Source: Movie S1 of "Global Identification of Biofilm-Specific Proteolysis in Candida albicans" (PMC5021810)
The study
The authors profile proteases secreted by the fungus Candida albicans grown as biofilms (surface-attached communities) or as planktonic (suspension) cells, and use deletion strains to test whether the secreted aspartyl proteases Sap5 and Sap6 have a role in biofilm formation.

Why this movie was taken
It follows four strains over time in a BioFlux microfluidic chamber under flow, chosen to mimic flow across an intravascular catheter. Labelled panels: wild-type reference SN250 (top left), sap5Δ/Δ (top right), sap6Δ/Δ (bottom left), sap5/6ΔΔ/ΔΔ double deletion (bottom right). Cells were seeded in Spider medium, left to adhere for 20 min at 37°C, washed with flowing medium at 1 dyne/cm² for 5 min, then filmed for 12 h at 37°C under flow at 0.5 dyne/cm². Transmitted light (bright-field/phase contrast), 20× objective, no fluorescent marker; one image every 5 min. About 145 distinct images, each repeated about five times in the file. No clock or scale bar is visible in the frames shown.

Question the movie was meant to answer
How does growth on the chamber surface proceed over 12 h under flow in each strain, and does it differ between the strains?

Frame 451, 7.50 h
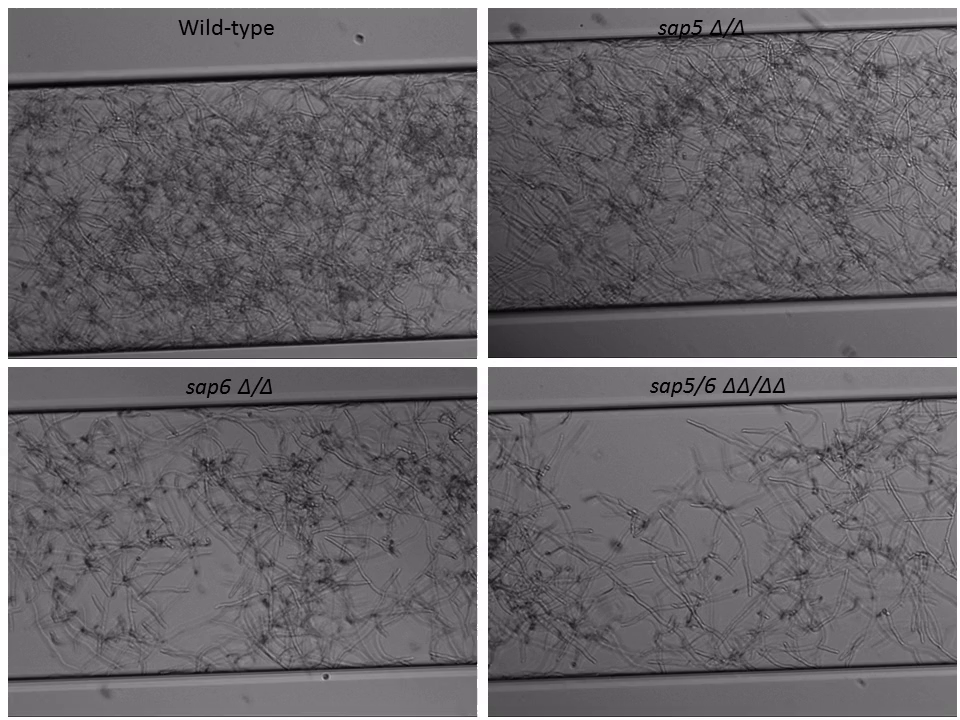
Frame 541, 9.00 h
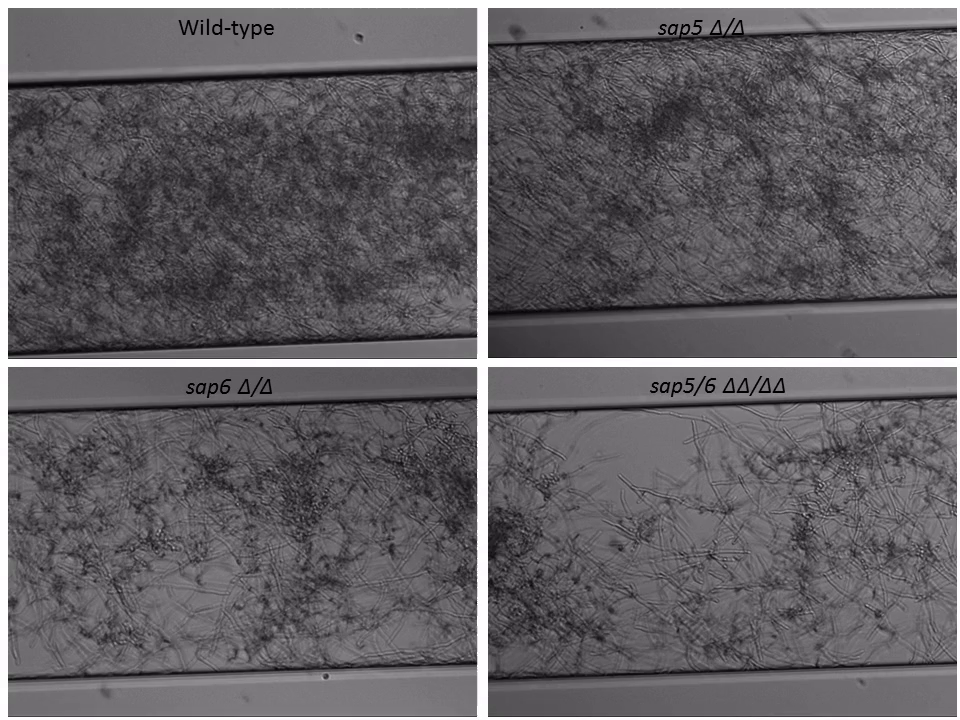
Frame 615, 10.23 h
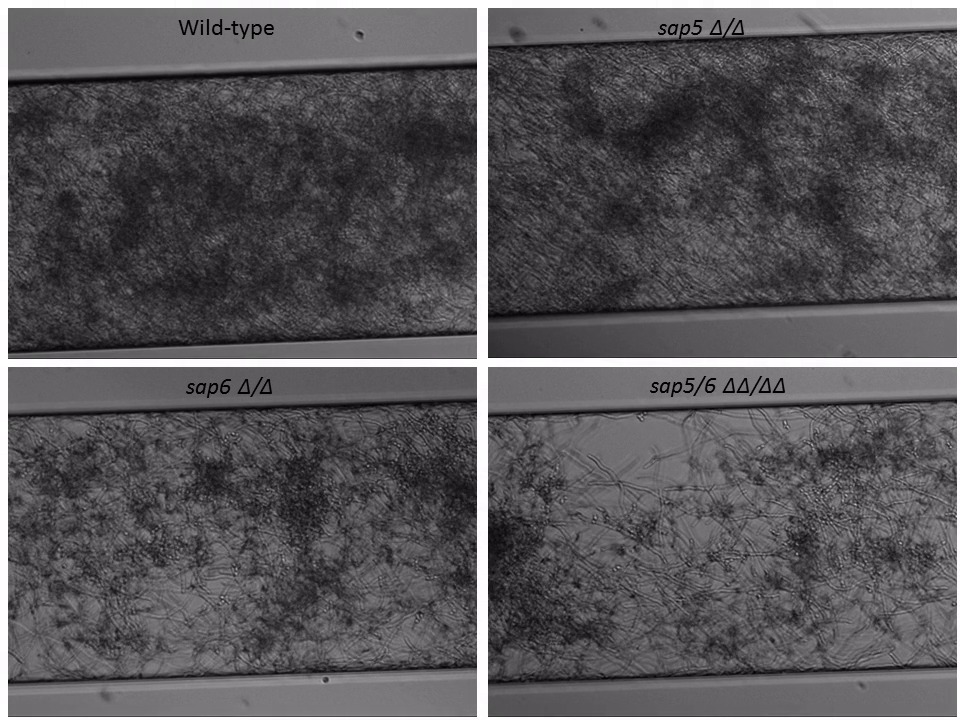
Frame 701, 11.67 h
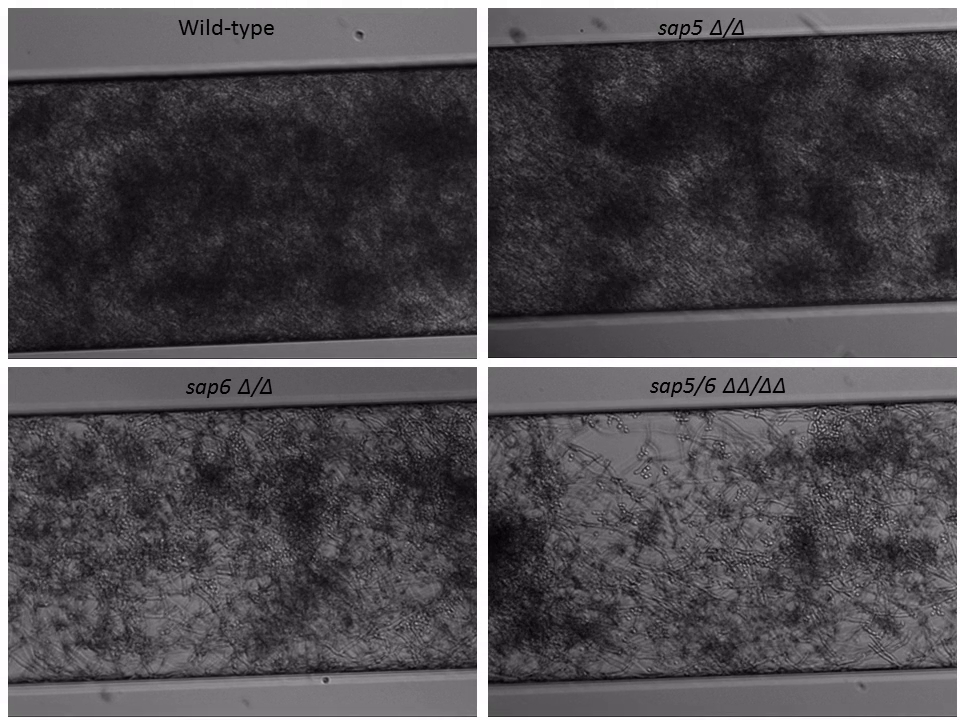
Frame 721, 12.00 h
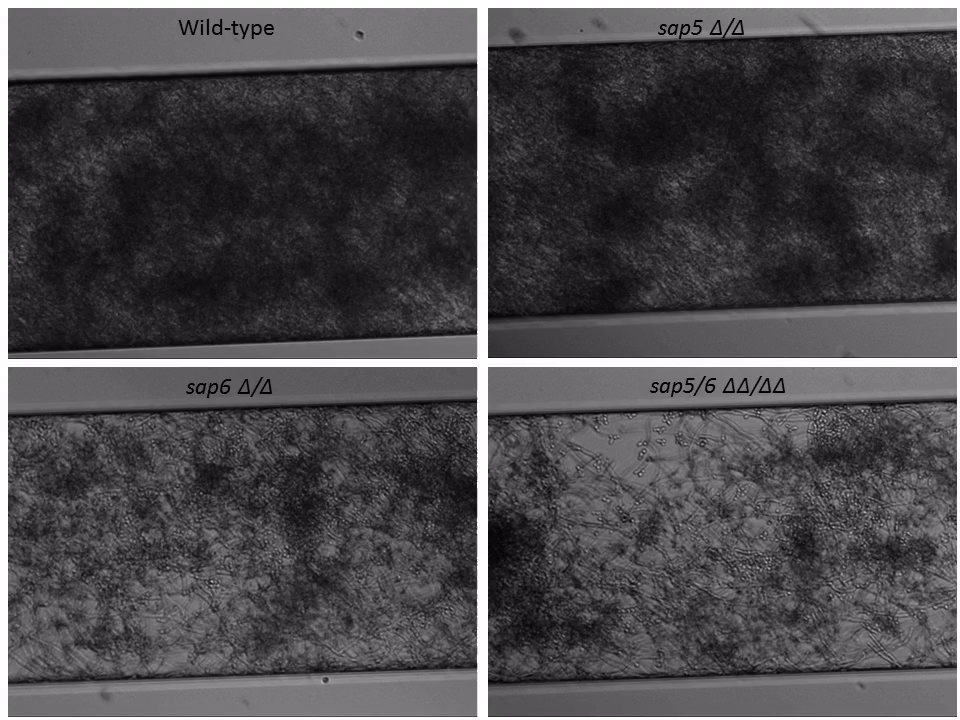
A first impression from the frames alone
Strains lacking Sap6 stop or slow in thickening in the last hour, at densities wild type and the sap5 mutant passed through. Between 11.30 and 12.00 h the sap6 mutant looks nearly unchanged and the double mutant gains little, while wild type and the sap5 mutant keep darkening. The notes measured the sap6 plateau from about 11.2 h. Fewer founders predict a delay, not a plateau at lower density. The two slowing strains share loss of SAP6, which could mean a late role in retention or accumulation. Loss of flow or medium in those channels, or detachment balancing growth, would look the same.

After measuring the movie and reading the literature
Two mutant channels stall; flow loss suspected
In one filmed channel each, the fungal film lacking Sap6 abruptly stops thickening in the last hour and the film lacking Sap5 and Sap6 only slows; the sap6 film freezes rather than losing cells, and loose cells in the double-mutant channel barely drift, so failing flow is the likeliest but unproven cause.

The stall is real in these two channels, but its cause is untested: flow was not recorded and each strain has one channel.

I measured light absorption in all 145 distinct images. Of the two strains lacking Sap6, one stops and one slows. The sap6 film gained 0.147 OD units per hour before 11 h, changed slope at 11.2 h, and was flat or slightly falling at 11.5-12 h. The double mutant's gain fell from 0.110 to 0.051 per hour. Neither wild type nor the sap5 mutant did this, and both passed the same densities still accelerating. Lamp drift and dark saturation do not explain it; the final image is nearly a repeat in all panels and carries little weight.

A role of Sap6 in holding cells is not supported. If cells left as fast as they grew, the picture should keep changing. Instead the sap6 film becomes more static: images 30 minutes apart correlate at 0.565 at 11.17 h and 0.747 at 11.93 h, while the figure falls in wild type and sap5. Seventy of 96 sap6 tiles turn negative, sparse and dense alike. The double does not follow: its correlation barely rises (0.551 to 0.583) and only 5 of 96 tiles turn negative. The two strains thus do not share one clear behaviour.

The double's clear gap hints at the channel. From about 10.6 h, three of three tracked yeast rafts drift the same way at 87-128 pixels per hour, roughly 0.03 µm per second. Loose cells at the stated flow should move thousands of times faster (inference). One of two hyphal tips followed there stops at about the same time and the other slows. Failing flow fits and is my best guess, at about 50%. But the rafts could be weakly stuck cells, I have no speed reference at confirmed flow, no raft could be tracked in sap6, and the double kept thickening for most of an hour afterwards. Nutrient exhaustion, a switch to yeast growth, or a genuine Sap6 effect remain possible.

Fewer founders (75, 72, 50 and 29 objects) fit the earlier delay, with the double a steady 2.3 h behind wild type, but not a stop.

The paper shows stills and 12-h areas in Fig. 6C and credits SAP6 with the larger role as the film matures; it gives no time curve or flow check. Its small replicate spread argues mildly against a chance channel fault. The flow papers I opened describe steady shedding and detachment-limited density, not this stall. Monitored flow with beads, low-density wild type and an add-back under flow would decide.

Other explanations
A. Detachment balancing growth, a Sap6 role in retention (about 0.1). Against: 1 of 1 stopped film becomes more static and I saw no cleared patches. For: yeast forms that can be shed are present; cells leaving between frames without changing fixed structures would be missed.
B. Intrinsic early arrest without SAP6, flow intact (about 0.15). For: both slowed strains lack SAP6; the paper gives SAP6 the larger role in maturation. Against: 1 channel each; one stops sharply, the other only slows; planktonic growth of the sap6 single mutant is normal (Fig. S8A).
C. Local nutrient exhaustion, self-inhibition or a switch from hyphal to yeast growth at normal flow (about 0.15). For: in the double's gap tips stall as budding yeast appear, and OD keeps rising. Against: WT and sap5 pass the same density without stalling, and sparse sap6 tiles stop too.
D. Fewer founders alone (under 0.05 for the stall). Founder objects at 0 h: 75, 72, 50, 29 (WT, sap5, sap6, double; threshold count, unequal areas). They fit the earlier delay: the double trails WT by 2.2-2.4 h from OD 0.1 to 0.35. An indirect route, sparse films shedding yeast that clog an outlet, is untested.
E. Display, focus or repeated frames (under 0.05): checks argue against, apart from the near-repeated final image.

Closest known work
Nearest: PMC5021810 (source, opened), same strains and movie, endpoint reduction. Left as new: the timing and sharpness of the sap6 stop, the frozen structure, and near-stationary rafts in the double.
PMC6707306 (passages opened): C. albicans under flow, detachment rate sets mature density; no sap6 growth curve in the passages read.
PMC5715965 (opened): flow imaging at 37 °C, continuous yeast detachment, and a warning that small fields misrepresent the film; no SAP mutants.
PMC2847914 (passages opened): yeast bud from upper hyphae and disperse under flow; PBS starvation cut release over 20-fold by 2 h; no SAP mutants in the passages read.
PMC5460171 (passages opened): Sap6 promotes aggregation and zinc uptake; no biofilm growth curve in the passages read.
PMC2647545 (passages opened): abrupt early detachment of whole biofilms; here biomass stays.
PMC3890532 (search abstract only): Sap6 and cell-surface integrity.

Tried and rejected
My first freeze figure for the double (0.66 at 12.00 h) was inflated by the near-repeated final image; re-measured to 11.93 h it is 0.583, barely up, so I withdraw freezing for the double. Automatic tracking of bright spots locked on static hyphae and threshold tracking was incomplete; raft positions are hand-read. Block-wise shifts showed no useful late difference between strains, which does not support a strain-specific freeze. Bright-dot counts rose in all strains, so more yeast in the mutants is not claimed. The 10.0-h dip is a one-pixel stage shift, not a flow event. Early views of WT, sap5 and the double showed no loose rafts to serve as a speed reference. One script failed.

